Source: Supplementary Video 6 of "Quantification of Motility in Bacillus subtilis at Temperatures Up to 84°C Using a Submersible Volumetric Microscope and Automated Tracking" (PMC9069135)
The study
The authors submerge a digital holographic microscope in a heated water bath, film B. subtilis (type strain ATCC 6051) in motility medium in a 1 mm deep chamber at a series of temperatures, and track cells to ask how temperature affects swimming.

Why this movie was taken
It is the 66 °C live-cell example in a series of temperatures. There is no stain or fluorescent marker; grey levels come from amplitude reconstruction of holograms (520 nm laser). Each frame is a maximum projection through Z of many reconstructed planes (400 to 800 µm of depth in the study), so cells at different depths are overlaid and depth cannot be read. For recordings above 50 °C the methods describe subtracting successive frames before reconstruction. Single panel, 250 frames at 15 frames/s, about 17 s. Scale bar 20 µm. Lateral resolution is about 1 µm, enough for single cells but not their internal structure.

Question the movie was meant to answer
At this temperature, how do objects in the field move, and is any movement active swimming or only passive movement?

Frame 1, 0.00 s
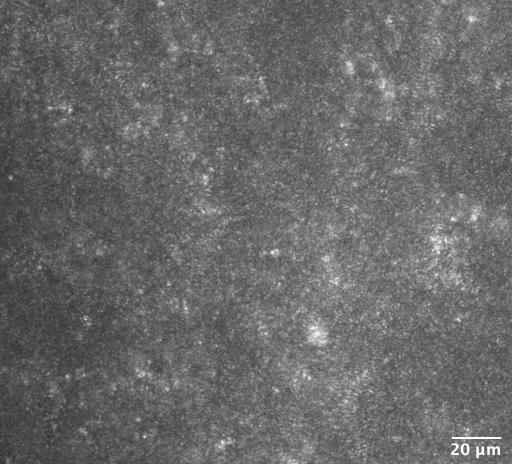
These are *Bacillus subtilis* cells suspended in motility medium at 66 °C, well above the roughly 50-55 °C at which the species stops growing. Each cell is normally a rod about 1 µm wide and a few micrometres long, with many flagella. Ions, mainly protons, flow through stator proteins in the membrane and turn the motors; the helical filaments bundle to push the cell in runs, and the runs are broken by tumbles. Swimming therefore needs an energised membrane, folded motor proteins and intact filaments. Heat speeds motor chemistry and thins the water, but extreme heat can make membranes leak and proteins unfold.

The experiment asks whether that machinery still works here. Swimming at tens of micrometres per second would carry a cell micrometres per frame along its own persistent path; Brownian motion would give small random steps, and convection a drift shared by neighbours.

At this moment the cells are probably scattered and sparse: a few compact spots, including one about 4 µm long near the centre, are of cell size, while the patch about 9 µm across below it is too large for one rod and may be a clump or overlapping, defocused cells. Much of the grain is speckle. One frame cannot separate live swimmers from passive bodies.

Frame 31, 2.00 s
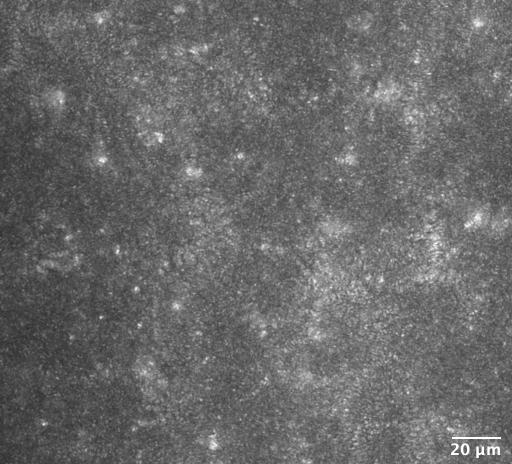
Some cells are swimming: their flagellar motors still push them on independent paths, far faster than the slow bodies around them. One faint, compact cell runs about 80 µm in 2 s, from near the centre across the left half, at about 35 to 45 µm/s. A second covers more than 50 µm on a downward course at about 35 µm/s, and a third enters from the right at about 30 µm/s. Brownian motion would carry a cell only about 2 µm in this time, and one current would not send them on such different headings. Known biology then implies that these cells keep an energised membrane, working stators and intact filaments.

Most of the brighter bodies behave differently. They travel only about 3 to 6 µm in 2 s, roughly 1.5 to 3 µm/s, and two in the left half drift in nearly opposite directions. Flow, perhaps differing with depth, or weak propulsion would explain these.

The 9 µm patch fades without travelling sideways, probably as a body moves through depth; this favours a defocused body over a solid clump.

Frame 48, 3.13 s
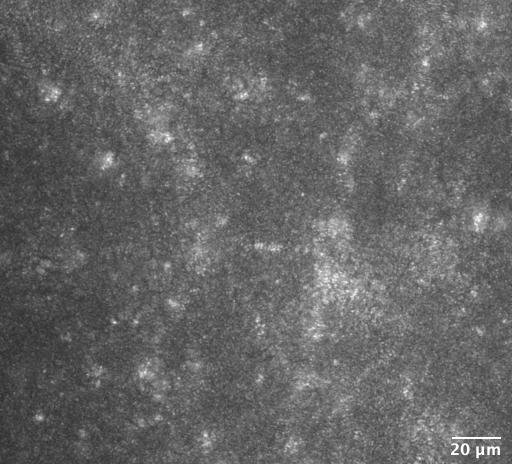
Swimmers and drifting cells now share the field, and their movements separate clearly. The fast cell on the left bends its course by roughly 35° and runs on for nearly 40 µm at about 30 to 35 µm/s, without stopping. Another in the lower left covers about 45 µm at 40 µm/s, and the cell that entered on the right keeps going at about 30 µm/s. A slower swimmer, at nearly 20 µm/s, passes close to the first in almost the opposite direction. Neighbours with opposed headings and tenfold different speeds from the drifting bodies fit flagellar propulsion; a smooth bend is more like a run curving than a full tumble.

The slower bodies form two groups. Several spread across the field slide the same way (rightward), while a similar number move the opposite way and slightly up, each by roughly 1.5 to 4 µm in 1.1 s. Brownian motion would scatter directions rather than align distant neighbours. The two groups lie side by side in projection, so they probably ride a slow counterflow at different depths, such as convection in the heated chamber.

These drifters show little thrust, but nothing here says whether motors, filaments or membrane energy have failed in them.

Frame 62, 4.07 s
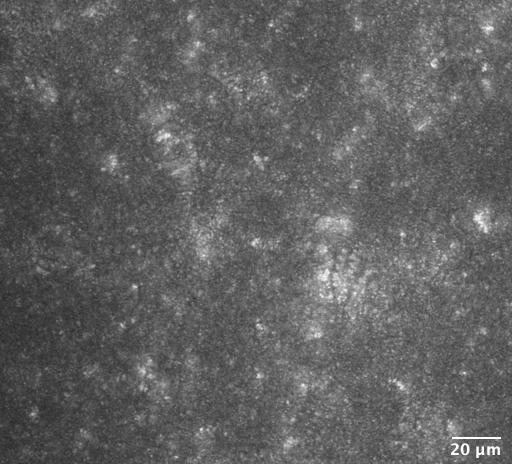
Several cells keep swimming across the two slow streams. The two swimmers on the left hold their runs at about 30 and 40 µm/s, covering roughly 20 to 25 µm each in 0.9 s. A new one in the upper right heads almost straight down for about 40 µm at 45 µm/s, and another starts leftward across the lower middle at 35 to 40 µm/s. Their headings are unrelated to one another and to the drift, as expected of cells each pushed by its own flagellar bundle.

The bright, slower bodies keep riding the streams: some slide rightward by about 2.5 to 5 µm, others slip back, slightly upward, by about 2 to 4 µm. A few barely move, as expected near a depth where the counterflow reverses. Weak thrust cannot be excluded for one of these cells, but shared headings favour flow.

One streak about 11 µm long, probably a short chain or two overlapping cells, soon loses most of its length and leaves a compact spot at one end. Tilting in depth or separation of overlaid cells could explain this; it is not evidence of lysis or division.

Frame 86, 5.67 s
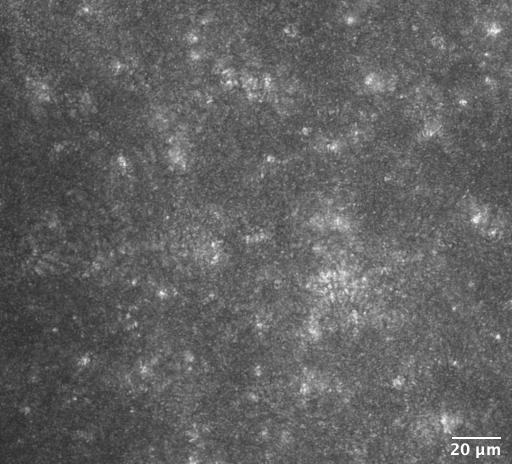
Active swimmers continue to cross the field, each on its own course. One cell runs leftward through the lower middle for over 50 µm at about 33 µm/s, nearly straight; one enters at the top and heads down for about 40 µm at 29 µm/s; a third comes in at the left and goes rightward about 50 µm at 45 to 50 µm/s. Two more on the left move at about 12 µm/s, slower but still steady and directed. Opposed headings at the same moment rule out a single stream carrying them. The range of speeds may reflect differing thrust, or swimming partly in depth, which the projection hides.

The slow bodies remain in two layers. Some slide rightward by roughly 4 to 6.5 µm in 1.6 s, others creep the opposite way, often with a slight upward component, by about 2.5 to 3.5 µm. They advance gradually, which fits slow flow with Brownian jitter.

Near the right edge, one bright body resolves into two spots about 9 µm apart. These are probably two cells that overlapped in projection and are separated by the opposing streams; division is very unlikely in about a second at this temperature.

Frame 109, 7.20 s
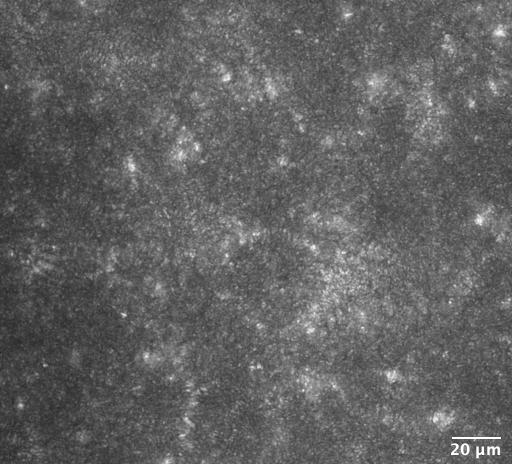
Flagellar swimming persists beside the slow drift. The cell that came down from the top curves gently as it runs on at about 25 to 30 µm/s, changing heading by roughly 30° without a halt. Another, left of centre, runs rightward about 40 µm at nearly 50 µm/s and passes between slow bodies near the centre. A third near the top moves about 18 µm at 20 to 25 µm/s. Gentle bending is what a bundle-driven cell does when rotational diffusion or a slightly uneven bundle steers it; no abrupt stop and turn is secure here.

The slow bodies stay in their two streams, moving rightward by about 3 to 5 µm or back and slightly up by about 2.5 to 4 µm. Near the centre, an elongated body and a compact one stay about 20 µm apart and hardly move, so the rapid change between them comes from the passing swimmer. The pair near the right edge now sits about 11 µm apart, supporting overlap rather than division.

Several bodies fade or sharpen nearly in place, probably through changes in depth or orientation, so their disappearance is not evidence of lysis.

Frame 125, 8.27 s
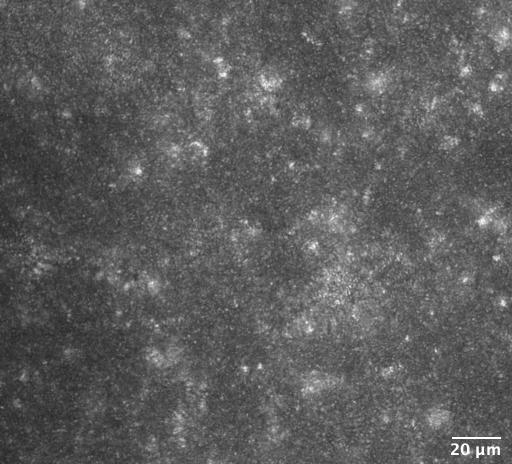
At least four cells are swimming well above the drift speed. The rightward runner keeps going for nearly 50 µm at 45 µm/s; one in the lower right heads downward about 30 µm at 20 to 35 µm/s while its course bends by about 25°; one in the middle goes straight up about 35 µm at 50 µm/s, and another in the lower left sets off downward. Opposite headings side by side are hard to obtain from flow, so each cell is probably being driven by its own motors.

The slower bodies still drift passively. Cells in the left, central and upper right parts slide rightward by about 2.5 to 4 µm, while a few barely move, as expected at different depths in slow shear.

Near the lower centre, two adjacent spots separate gradually from about 3 to 6 µm. The left one drifts away while the other stays almost still, so these are probably two cells in different fluid layers rather than daughters dividing.

At the lower right, a bright body softens into a disc about 10 µm across, probably through a change in depth rather than lysis.

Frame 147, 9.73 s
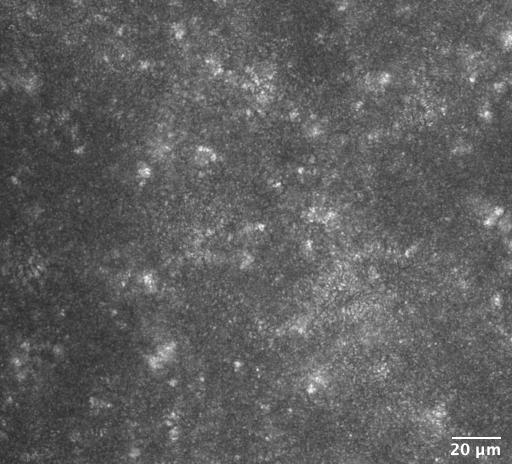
Swimming is especially plain now: seven or eight cells cross the field within 1.5 s on unrelated headings. One goes straight up through the middle for about 70 µm at 50 µm/s while another, to its left, goes down about 40 µm at 30 µm/s. On the right, two swimmers at about 45 and 55 µm/s cross almost at right angles in projection and both continue, probably at different depths. A cell at the lower right holds a steady 30 µm/s for nearly 40 µm. No current could carry neighbours up, down and across at once, so motors in these cells still deliver strong thrust.

The slow bodies keep to their two streams at about 1.5 to 3 µm/s. The bright spot and arc-shaped body in the upper left slide rightward by about 3 to 4 µm, while others in the lower half slip back by about 2.5 to 4 µm.

Near the right edge, a bright body resolves into two spots about 6 µm apart while drifting rightward as a unit, probably one tilted rod or an unseparated pair. A patch in the upper centre spreads into grain nearly in place, probably through a change in depth rather than lysis.

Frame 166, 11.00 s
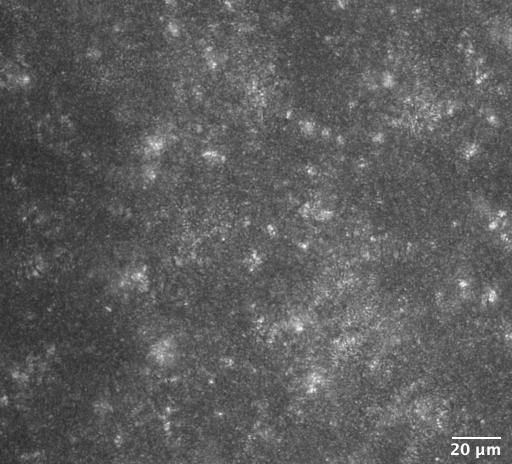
Several cells go on swimming while most bright bodies drift. One fast cell covers about 50 µm toward the upper left at 50 µm/s, its course curving by nearly 30°; the upward swimmer leaves at the top at a similar speed; others move at about 20 to 40 µm/s in the right and lower parts of the field. They keep moving as they turn, so these look like curved runs; a sharp tumble would be harder to follow and cannot be ruled out.

The drifting bodies are turned passively. Over 1.3 s a cell near the centre moves rightward about 4 µm, lengthens to roughly 7 µm, then becomes compact again without speeding up, as a rod or short chain rotating through the image plane would. Its lower neighbour also drifts rightward, while a cell to its right slips back, fitting sheared flow.

The pair near the right edge stays about 6 µm apart. In the lower left, a two-lobed body softens into a disc nearly in place, probably through a change in depth. A faint 10 µm streak right of centre flickers without travelling, so it is not a swimmer's path.

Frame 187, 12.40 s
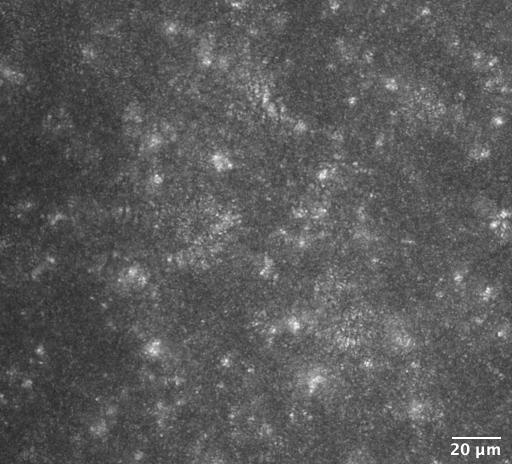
The swimmers span a wide range of speeds. A fast cell in the lower left runs nearly 60 µm at 50 µm/s, another in the lower middle goes leftward about 30 µm at 26 µm/s, and a compact one rising from the lower edge swims steadily at only about 15 to 20 µm/s. A fourth moves rightward past the centre at a similar pace. All are directed and far above the drift, so differing thrust between cells, or a steep path in depth, is more likely than flow.

The slow bodies remain passengers in two streams: some slide rightward and slightly down by about 2.5 to 6 µm, while others slip back and slightly up by 2 to 4 µm.

Right of centre, a spot thins into a short arc and then becomes compact and bright while drifting steadily, probably a rod turning by Brownian rotation or shear. The lower-left disc sharpens again, showing that blurred bodies can return to compact focus without lysing.

The right-edge pair now shows several lobes about 10 µm across, so overlapping cells or diffraction are as likely as a single rod.

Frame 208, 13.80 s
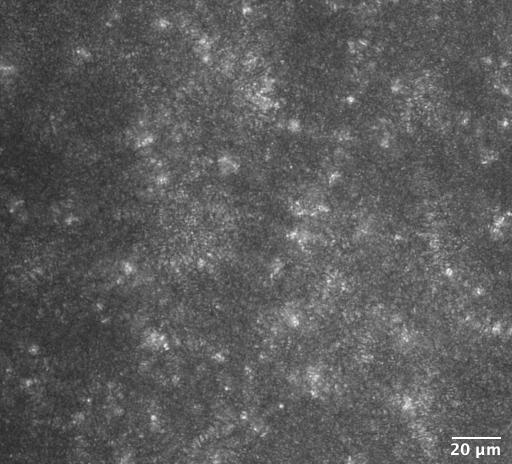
One swimmer shows its thrust in detail. The compact cell rising through the lower centre speeds up from about 16 to 27 µm/s while its course bends, covering nearly 30 µm without stopping. More engaged stators or a tighter bundle could do this, or the cell may simply have tilted into the image plane. Others are faster: one in the upper right runs about 50 µm at 49 µm/s, one at the lower right about 30 µm at 46 µm/s, and one enters at the top and heads down at 32 µm/s. Their headings differ, so they are not carried together.

The slow bodies stay in two streams. Some move rightward by about 2 to 5.5 µm, others slip back, often slightly upward, by 3 to 4.5 µm. Backward drifters occur in the upper left as well as the lower half, so the streams overlap; this favours layers at different depths.

Near the centre, an elongated body drifts rightward about 4 µm while its tilt swings one way and back, without its path following its long axis. A bundle would push a rod along that axis, so Brownian rotation or shear is more likely for this one. An arc-shaped body above it fades to a dim disc, probably through a change in depth rather than lysis.

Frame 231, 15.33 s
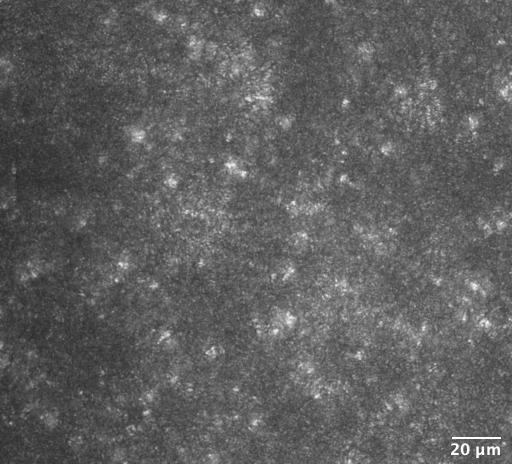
Swimmers still run on opposed courses within the same part of the field. The cell that sped up below the centre continues toward the upper left at about 30 to 35 µm/s, while another, upper left of it, swims almost straight toward it at about 13 µm/s. Elsewhere, cells cover about 45 µm at 40 µm/s on a downward-left course, and 35 to 45 µm at 30 to 45 µm/s rightward near the lower edge. Such nearly head-on paths need self-propulsion; the slow counterflow alone is several times too weak even for the slower cell.

The brighter, slower bodies remain passengers, moving rightward by about 3 to 5 µm or slipping back, often slightly upward, by about 2 to 3.5 µm in 1.5 s.

The faded disc left of centre sharpens into two spots about 6 µm apart that stay together. This supports a change in depth rather than lysis; it could be a tilted rod, a joined pair or overlapping cells.

In the lower centre, one bright cell barely moves while a fainter spot emerges beside it, probably another cell coming into focus rather than a daughter.

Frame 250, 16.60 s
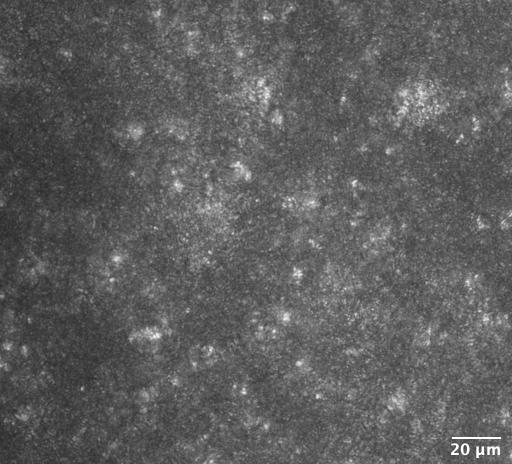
The movie ends with both kinds of movement still present, so heat has not silenced the whole population within these 17 s. A swimmer in the lower right moves about 33 µm at 30 µm/s, one in the lower left goes upward about 25 µm at 23 µm/s, and a slower one left of centre holds a downward-right course at about 13 µm/s. The motors of these cells are evidently still powered.

Other cells are carried in two opposing streams: those left of centre, at the top and right of centre mostly move rightward and slightly down by about 2 to 4 µm in 1.3 s, while others, including ones in the left half and lower centre, slip back and slightly up by about 1 to 3 µm.

The two-spot body left of centre drifts about 2.5 µm as a unit, favouring a single tilted rod or joined pair. In the lower left, a body fades, returns and stretches to about 13 µm, probably through changing depth, tilt or overlap; growth cannot be that fast. A grainy disc about 20 µm across in the upper right brightens in place, more likely a defocused body than a cell cluster.

Thrust is weak or absent in the drifters, but the cause remains unresolved.

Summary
*B. subtilis* normally swims when ions, mainly protons, flow through stators in an energised membrane and turn the flagellar motors, whose bundled filaments push the rod. At 66 °C, above the growth limit, some cells here still do this. From the first 2 s to 16.60 s, faint, compact cells cross the field at about 20 to 50 µm/s, a few at 12 to 20 µm/s, on unrelated headings. More than 15 give well-supported tracks, some tens of micrometres to over 100 µm long. Several curve gently without stopping.

Most brighter bodies behave differently. They move at roughly 1 to 4 µm/s in two opposing groups that persist through the movie and overlap across the field, so the fluid probably shears in layers at different depths, perhaps by convection. Some lengthen and shorten, as rods turned by Brownian rotation or shear would, and others blur and sharpen, probably by changing depth. None of this shows lysis, growth or division.

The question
The movie answers it: both active swimming and passive movement are present. The best evidence for swimming is at 8.27 to 9.73 s, when cells run up, down and across the field at 30 to 55 µm/s at the same time, and at 13.80 to 15.33 s, when two swimmers take nearly head-on paths. Brownian motion moves a cell only about 2 µm in 2 s, and the slow streams are about tenfold slower than most swimmers. Speed alone would not settle it: in the study's killed-cell movie at 84 °C, bodies also travel at about 20 µm/s, but all on one shared heading. Here headings are independent. A killed-cell movie at 66 °C would be the closer control.

The swimming fraction cannot be read, because swimmers are faint, cross different depths and enter and leave. Flow could still hide weak thrust in drifters, and sharp tumbles would be hard to follow.

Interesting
1. Strong swimmers and passive cells coexist. The drifters may have lost membrane energy, motors or filaments, or may never have been motile. Confidence in the two behaviours is high, in any cause low. Cells swimming on the sodium-type MotPS stator are about fivefold slower than MotAB swimmers (PMC5380961), so the fast cells here probably use proton-driven MotAB. Tracking *motAB* and *motPS* mutants at 66 °C, with a membrane-potential dye and flagellar stain, would test this.

2. One cell speeds up from about 16 to 30 µm/s while its course bends (12.40 to 15.33 s). It may have engaged more stators or tightened its bundle, or merely tilted into the image plane. Confidence is low. Tracking in 3D would separate these.

3. Slow cells trace a lasting counterflow that could be mistaken for weak motility. I am fairly confident of flow, less so of convection. Beads or killed cells tracked in 3D at 66 °C would map it, and subtracting it would expose residual thrust.

